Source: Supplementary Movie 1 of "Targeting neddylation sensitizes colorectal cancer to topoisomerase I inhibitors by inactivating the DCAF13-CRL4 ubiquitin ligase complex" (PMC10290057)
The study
TOP1 is a nuclear enzyme that cuts and reseals one DNA strand to relieve twisting. The authors treat human colorectal cancer cells with the TOP1 inhibitor SN38, alone or with inhibitors of neddylation (pevonedistat), of ubiquitin activation (TAK243) or of the proteasome (bortezomib), and ask what happens to TOP1.

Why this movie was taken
It is the control of a set of eight, in a live cell given only DMSO, the drug vehicle. TOP1 carries a HaloTag and is imaged by single-molecule fluorescence microscopy with inclined laser illumination and a 100x objective; bright spots are the TOP1-HaloTag signal, and the yellow-green is a display colour. The text says HCT116 cells; the movie legend names both U2OS and HCT116. One panel, 500 frames, about 20 ms apart by the printed clock (0.00 to 9.98 s). No scale bar. Spots were tracked to measure jump distances.

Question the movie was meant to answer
Without TOP1 inhibitor, how many TOP1 molecules are seen, and how does each behave over time?

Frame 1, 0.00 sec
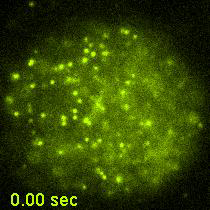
TOP1 works throughout the nucleus. It clamps around DNA, nicks one strand through a transient covalent bond, lets the helix swivel to release the twist built up by transcription and replication, then reseals and leaves. Without a drug, other work shows that cleavage is brief, so a TOP1 molecule should alternate between diffusing through nucleoplasm and pausing on chromatin. SN38 would trap the cleaved complex; this vehicle-only cell gives the baseline for how many molecules are visible and how long each stays put.

At the start, TOP1 is spread across a rounded territory that is probably one nucleus, since TOP1 is nuclear and the surroundings are nearly dark. Roughly fifty compact spots stand out, each probably one or a few TOP1-HaloTag molecules that barely moved during the exposure, as expected if they were held on DNA. Some sit in touching pairs or smears, which could be neighbouring molecules or one moving. The haze between them probably combines molecules diffusing too fast to form a spot with others out of focus; it is stronger on one side, where inclined illumination or nuclear thickness could hide spots, so the uneven spot density need not reflect TOP1 distribution. One frame cannot separate bound from slow molecules, nor bound from covalently attached.

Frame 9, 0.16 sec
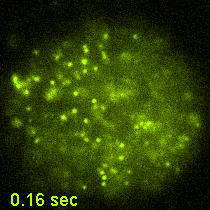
TOP1 is behaving as two populations, one held in place and one mobile, as expected of an enzyme that repeatedly engages and leaves DNA. At least a dozen molecules, including several in the spot-rich half of the nucleus, stay almost exactly where they were for the whole 0.16 s. That is far too still for free diffusion, so they are probably on chromatin, though covalent attachment cannot be told from ordinary binding.

Others leave quickly. One of the brightest near the nuclear edge is gone by 0.06 s, and one of a close pair disappears while its partner stays. Release into fast diffusion would explain this, but so would bleaching or leaving the focal plane. Meanwhile new spots appear, including a third beside a stationary pair near the lower nuclear margin and a cluster at the spot-rich edge. Blurred patches, such as one appearing near that cluster by 0.14 s, are probably molecules moving during the exposure or out of focus. Gains roughly offset losses, suggesting turnover rather than net accumulation.

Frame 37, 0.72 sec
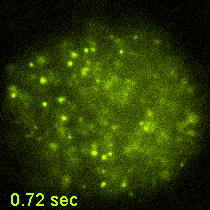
TOP1 without inhibitor is holding chromatin for a wide range of times. At least five molecules, including one near the lower nuclear margin and two in the spot-rich half, keep their places throughout these 0.56 s, so they are probably DNA-associated. One of them gains a touching neighbour by 0.26 s and is alone again by 0.54 s, the behaviour expected of a brief binding visit, though bleaching could also end it. Other molecules arrive and stay: one at the spot-rich edge is present from 0.34 s onward, another in the lower nucleus from 0.54 s.

Compact spots nevertheless fall by about a third, from about 53 to 37, most of it before 0.3 s, so the earlier balance of gains and losses does not hold. The haze dims as well. The cell is unlikely to lose that much TOP1 so fast; dye bleaching or entry into a dark state is the likelier cause, and it would make residence times look too short. A hazy patch in the spot-poor half persists, perhaps TOP1 concentrated in a nucleolus, where it gathers in Drosophila cells (PMC8661406), or molecules out of focus.

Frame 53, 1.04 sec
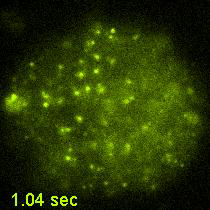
TOP1 is still exchanging between held and mobile states, and single sites now show both arrival and departure. At least four molecules stay put for the whole 0.32 s, including one at the spot-rich edge and one nearby in the interior; both gain close neighbours while they remain. An interior molecule holds from 0.72 to 0.82 s, then is gone by 0.88 s. Farther up, another sits at one site at 0.78 and 0.82 s; by 0.88 s that site is empty and a spot holds close by through 1.04 s. This could be one molecule hopping to new DNA or two separate molecules.

The number of compact spots fluctuates between about thirty and forty without a trend, so after the early drop, arrivals from the mobile pool, or dye recovery, now roughly balance release and bleaching. The broad patch at the spot-rich edge at 1.04 s probably combines mobile or out-of-focus molecules. The interior haze in the spot-poor half has faded, making my nucleolar suggestion less likely, although haze near that half's edge persists.

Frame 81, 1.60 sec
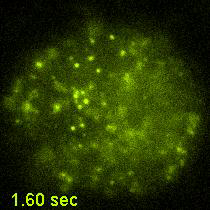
TOP1 keeps cycling between held and mobile states, and single sites now give clearer dwell times. One molecule near the upper nuclear margin keeps its place throughout these 0.56 s, so it is probably on chromatin. Stays elsewhere are shorter: an interior molecule holds until 1.22 s and is gone by 1.32 s, and another, at the spot-rich edge, appears by 1.42 s, holds at 1.50 s and is lost by 1.60 s. Release would explain these endings, but so would bleaching, blinking or leaving focus.

The bright edge patch spreads into haze, gives way to separate spots by 1.42 s and is mostly dispersed by 1.60 s, so it was probably a passing coincidence of molecules rather than a stable TOP1 assembly. Several molecules gather in the spot-rich interior at 1.60 s, some around a site occupied through 1.50 s; this could be chance or locally accessible DNA. Haze at the opposite edge persists, which suits out-of-focus bound molecules better than fast diffusers.

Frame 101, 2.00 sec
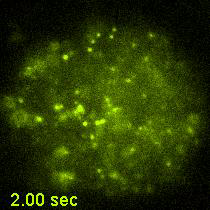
TOP1 continues to bind for widely different times, and some stays now exceed a second. The molecule near the upper nuclear margin, held since about 0.9 s, is still in place at 2.00 s, and a neighbour joins it by 1.80 s and stays. In the spot-rich interior, one molecule keeps its site from 1.60 s to the end, and another arrives just below it by 1.74 s and also holds. These are probably on chromatin. Since no drug is present, a long stay need not mean trapped cleavage; noncovalent binding or repeated nicking at one site would look the same.

Other stays are shorter: one molecule farther up is lost by 1.80 s, and a nearby one holds from 1.74 to 1.86 s before that site empties. A site left of the cluster stays occupied through 2.00 s with small shifts, perhaps one molecule on moving chromatin or successive visitors close together. The cluster itself keeps rearranging as members come and go, so it is probably a frequently visited region rather than a fixed TOP1 assembly.

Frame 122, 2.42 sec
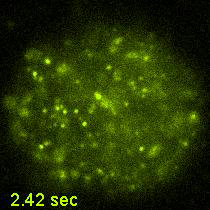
TOP1 is still mixing long holds with brief visits, and one of the longer stays ends here. At the upper nuclear margin the first molecule, held since about 0.9 s, remains through 2.14 s and is gone by 2.20 s, a visit of about 1.3 s. The neighbour that joined it by 1.80 s stays on through 2.36 s and is barely detectable at 2.42 s. Separate losses beside a surviving partner suggest that each molecule ends its stay independently, by release, bleaching or blinking.

In the spot-rich interior, one bright molecule keeps its site throughout, and another near the lower nuclear edge appears by 2.14 s and stays, so both are probably on chromatin. A molecule nearer the nuclear centre holds from 2.20 s and at 2.42 s has a diffuse streak beside it, probably another molecule moving during the exposure. The earlier cluster has thinned to scattered spots, supporting chance or repeated visits over a stable assembly. Other bright patches, including one in the upper nucleus at 2.08 s, vanish within 0.06 s, too briefly to suggest lasting binding.

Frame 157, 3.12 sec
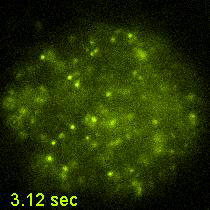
TOP1 is still turning over at most sites while a few molecules hold, and steady binding is now clear on both sides of the nucleus. At the edge of the spot-poor half, one signal keeps its place for all 0.70 s, supporting my reading of the haze there as held TOP1, partly out of focus. Two molecules in the lower spot-rich half arrive by 2.54 s and stay through 3.12 s, probably on chromatin, although a quick replacement at the same site between sampled moments would look the same.

Others end their stays. The molecule nearer the centre remains at 2.54 s after its diffuse streak has gone, as expected if the streak was a separate moving molecule, and is lost by 2.66 s. In the upper spot-rich interior, a bright patch breaks up and a loose row of spots is present by 2.88 s. By 3.12 s most are gone, leaving two near earlier positions, so the row was probably chance or brief visits rather than a TOP1 assembly.

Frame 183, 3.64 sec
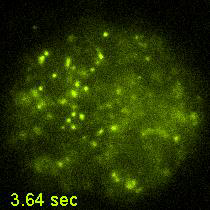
TOP1 is collecting on the spot-rich side of the nucleus because new molecules settle while earlier ones still hold. Two interior molecules keep their places for all 0.52 s, so they are probably on chromatin. Beside the upper one another arrives by 3.46 s and stays; near the lower one, one site fills by 3.30 s and a second by 3.46 s. The first of these holds until 3.56 s, and by 3.64 s a spot lies slightly displaced, either a short hop or a replacement. The resulting group therefore looks like overlapping independent visits, perhaps to accessible DNA, rather than an assembly.

Elsewhere, a lower-left molecule holds through 3.56 s and is gone by 3.64 s, through release, bleaching or blinking. The signal at the spot-poor edge persists again, making about 1.2 s in all, but is broader at the end. Rising numbers of compact spots show that arrivals or dye recovery can outpace bleaching. A curved streak in the spot-poor half, absent at 3.56 s, is probably moving or blurred molecules rather than a TOP1 filament.

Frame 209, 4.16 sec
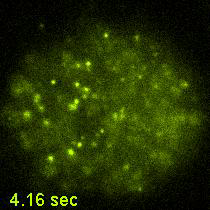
TOP1 molecules that had settled close together now leave one by one, as expected if each holds chromatin independently. Of the four in the lower spot-rich group, three are missing by 3.72 s, while the lowest keeps its site through 3.98 s, is barely detectable at 4.08 s and is gone by 4.16 s. A pair at the spot-rich edge also loses one member before the other. Release, bleaching or blinking could end each stay.

Two neighbouring interior molecules and one at the upper margin hold for all 0.52 s, so they are probably DNA-bound. Near them, a spot shifts twice by 3.90 s and then stays put, which could be one molecule hopping to new DNA or successive visitors. Lower down, one site fills by 4.08 s and stays occupied.

The curved streak becomes a blur by 3.72 s and then disperses, further evidence against a filament. The spot-poor edge signal lasts through 3.98 s, roughly 1.5 s in all, before fading into haze.

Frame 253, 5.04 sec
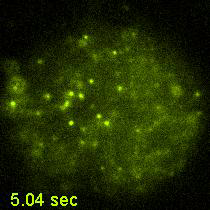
TOP1 keeps replacing itself on chromatin: almost none of the molecules bright at 4.16 s is still held at 5.04 s, yet others occupy nearby sites. The upper-margin molecule stays until 4.60 s and is gone by 4.74 s, ending a visit of roughly 1 s. An interior neighbour holds through 4.46 s and is lost by 4.60 s. Release, bleaching or blinking could end either stay.

Arrivals continue meanwhile. One molecule at the spot-poor edge appears by 4.46 s and keeps its place to the end, so sharp, sustained binding is not confined to the spot-rich half. In the upper nucleus a close pair is present by 4.74 s, and only one member remains at 5.04 s.

The spot-rich interior cluster had mostly emptied by 4.30 s, and a similar group has formed there by 5.04 s, including one molecule present since 4.90 s. Different molecules probably revisit this region, by chance or because its DNA is accessible. Round, blurred discs at both edges are probably defocused molecules rather than large TOP1 assemblies.

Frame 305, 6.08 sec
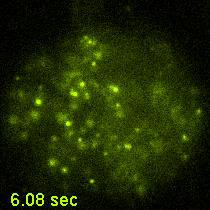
TOP1 continues to pair brief holds with longer ones, and new binders again match or exceed losses by the end. One molecule in the upper spot-rich interior occupies nearly the same site from 5.22 s through 6.08 s, shifting only slightly, so it is probably held on moving chromatin, although a quick replacement would look similar. The interior molecule noted at 4.90 s stays sharp through 5.38 s, then gives way to a dimmer, blurred signal; the cluster member below it, already present at 5.04 s, keeps its place through 5.56 s and is gone by 5.74 s. At the spot-poor edge, the molecule seen since 4.46 s ends its stay after 5.22 s.

Meanwhile others settle: one at the lower margin is present from 5.74 s onward, a second near the lower-left margin from 5.90 s, and several in the spot-rich half hold from 5.90 to 6.08 s. No drug explains these holds, so they belong to TOP1's ordinary binding.

The blurred disc in the spot-poor half stays put through 5.38 s, then disperses, supporting a held, out-of-focus molecule. Arrivals from the mobile pool, or dye recovery, must still be offsetting bleaching.

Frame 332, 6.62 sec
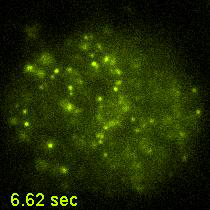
TOP1 now shows its steadier binding most plainly, with several molecules holding for all 0.54 s while those around them turn over. Two in the upper interior keep their sites; one dims around 6.36 s and brightens again, so a dim spot need not mean release. The other is bright and broad at first, then compact from 6.26 s, probably because a close neighbour left. A third holds near the lower margin and a fourth at the spot-poor edge, where a second arrives by 6.16 s and stays. All are probably on chromatin, and without drug this is ordinary binding.

Elsewhere, the interior cluster seen at 6.08 s is gone by 6.26 s. A bright molecule in the spot-rich half holds through 6.44 s, blurs and is lost by 6.62 s, through release, bleaching or loss of focus. Below it, another settles by 6.36 s and remains. A central streak at 6.62 s, absent at 6.52 s, is probably moving or overlapping molecules. Arrivals still largely balance losses.

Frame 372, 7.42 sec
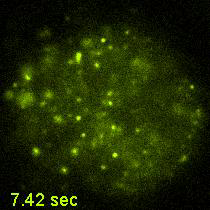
Several of TOP1's ordinary holds now last well over a second, one reaching about two, while most neighbouring molecules turn over in a few tenths. In the upper interior, the molecule followed since about 5.2 s stays within a spot's width until about 7.2 s, then vanishes, while a brighter neighbour is lost by 6.76 s. The molecule near the lower-left margin, there since about 5.9 s, keeps its site throughout, about 1.5 s so far. One just above it holds at full brightness until about 7.28 s and then goes in a single step, as release or bleaching of one dye would do. An interior site fills by 6.88 s, is empty at about 7.1 s and is filled again by 7.20 s, so a dye blinked or a second molecule bound there.

To the lower left, a broad signal at 7.02 s stays in place and sharpens by 7.42 s. This supports some blurred discs being held molecules out of focus, here moving toward the focal plane. The two spot-poor edge signals persist, one ending slightly displaced and the other fading into haze.

The central streak has broken up by 6.76 s, so it was transient motion or overlap.

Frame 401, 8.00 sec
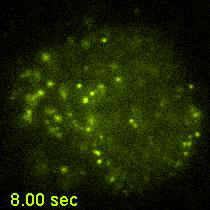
Ordinary TOP1 binding again splits into holds that outlast this 0.58 s interval and much shorter visits. One molecule near the lower-left margin, another at the upper margin and a third at the spot-poor edge keep their sites throughout, so they are probably on chromatin; the upper one dims at 7.80 s and recovers, so again dimness need not mean release.

In the spot-rich half, a broad signal also holds, probably a bound molecule slightly out of focus. A sharper neighbour appears beside it by 7.52 s, shifts a little and is gone by 7.90 s, through release, bleaching or blinking. Its departure leaves the first in place, which again suggests independent binding.

The spot-poor edge collects molecules: one holds from 7.72 s, another from 7.90 s, and a close pair is new at 8.00 s. Binding there is therefore sparse rather than excluded. A streak inside that half at 7.72 s is lost by 7.80 s, so it was probably moving or overlapping molecules.

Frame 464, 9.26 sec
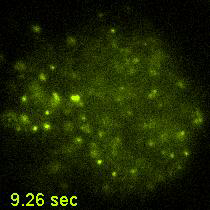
TOP1 holds chromatin through this whole 1.26 s interval at two sites, one near the lower margin and one at the spot-poor edge. Both barely move, so each is probably one DNA-bound molecule, although quick replacements would look the same. Beside the edge molecule, one member of the pair new at 8.00 s also holds, through 9.04 s, and is gone by 9.26 s. Ordinary binding there can therefore exceed a second.

In the upper spot-rich half, one molecule settles by 8.20 s and another joins it by 8.42 s. The first is lost by 9.04 s while the second remains, dim, at 9.26 s, again suggesting independent visits.

The lower-left molecule, held since about 5.9 s, vanishes abruptly just after 8.44 s, ending a visit of about 2.6 s. So sudden a loss fits release or bleaching better than drift out of focus; the broad signal at that site near 8.64 s comes after an empty gap, so it is probably a brief passer-by or a blink. The very bright interior patch, absent at 9.04 s, probably contains touching molecules; whether they stay bound is still unknown.

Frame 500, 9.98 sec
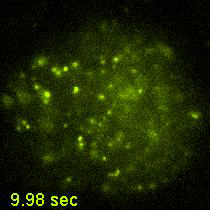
TOP1 ends this drug-free recording still turning over: no lasting, nucleus-wide shift to bound molecules is visible. The very bright interior patch is gone by 9.38 s, so its touching molecules were a brief coincidence or visit, not a stable assembly.

Other molecules hold. A site in the lower interior stays occupied for all 0.72 s, and a close neighbour is present by 9.50 s, so both are probably on chromatin. In the upper spot-rich half, three molecules settle by 9.74 s and keep their places to the end. A lower-left one holds through 9.50 s and is lost by 9.62 s, through release, bleaching or blinking. A blurred signal at the spot-rich edge becomes compact by 9.98 s, either a bound molecule coming into focus or a new arrival.

Over ten seconds, dozens of molecules are visible at most moments; many visits last tenths of a second and a few exceed one. This sets the baseline for SN38, although bleaching and defocus shorten apparent stays.

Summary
TOP1 relieves DNA twist by binding, nicking, resealing and leaving, so in a drug-free nucleus it should alternate between diffusion and pauses on chromatin. This vehicle-treated cell fits that picture. About fifty compact spots, each probably one or a few slow or bound molecules, were visible at 0.00 s. They fell by about a third by 0.72 s, probably mainly through dye bleaching or dark states, then fluctuated as arrivals or dye recovery offset losses. Many stays lasted tenths of a second. Longer holds included one at the upper nuclear margin from about 0.9 to 2.14 s, one in the upper interior from about 5.2 to 7.2 s and one near the lower-left margin from about 5.9 to 8.44 s. Close neighbours usually left at different times, and groups at 1.60, 3.64 and 9.26 s soon dispersed, so they were probably overlapping independent visits rather than assemblies. The haze, probably mobile plus out-of-focus TOP1, dimmed to about half over the recording. At 9.98 s turnover was continuing, with no lasting shift toward bound molecules.

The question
The movie answers this partly. Without inhibitor, roughly fifty spots are visible at 0.00 s and about thirty to forty in many later frames (1.60, 3.64, 6.62 and 9.98 s). These are spots in focus and labelled, not the cell's TOP1 total. Behaviour is mixed: brief visits (1.42 to 1.60 s), a few dozen holds beyond a second with the longest about 2.6 s (5.88 to 8.44 s), and blurs that are probably moving or defocused molecules. One dim spot in the lower interior recurs at the same place all through the movie; without clear step bleaching it may be a stationary contaminant rather than one TOP1. Bleaching, blinking, defocus and replacement prevent true residence times, and covalent attachment cannot be recognised. In the SN38 movie, the same spot criteria put about half of spot sightings in the first 2 s into stays of at least 0.5 s, against about a quarter here. That is the direction trapping predicts, but it compares single cells of different brightness and bleaching.

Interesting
First, TOP1 spots returned to the spot-rich interior at 1.60, 3.64, 5.04 and 6.08 s. Across the nucleus, returns to within about a spot's width after at least 0.5 s are about 1.3 times as frequent as when positions are scrambled locally. Accessible or actively transcribed DNA could attract repeated visits, but blinking of one dye would look the same; confidence is low. Co-imaging active RNA polymerase II with and without transcription inhibition, using a non-blinking dye, would test this.

Second, compact spots favoured one half throughout, while haze favoured the other. The asymmetry is clear, but its cause is probably optical: tilted illumination or nuclear thickness. Sharp holds at the spot-poor edge (4.46 to 5.22 s) argue against exclusion. Reversing the illumination tilt or refocusing would test this.

Third, some held spots shifted slightly (5.22 to 6.08 s), one at the spot-poor edge drifted steadily (6.16 to 8.4 s), and others were replaced by a spot close by (3.56 to 3.64 s). This could be chromatin motion, short hops or replacement; confidence is low to moderate. Two-colour tracking with a labelled histone or locus, at sparser TOP1 labelling, would separate these, and a catalytically dead TOP1 would show whether cleavage matters.

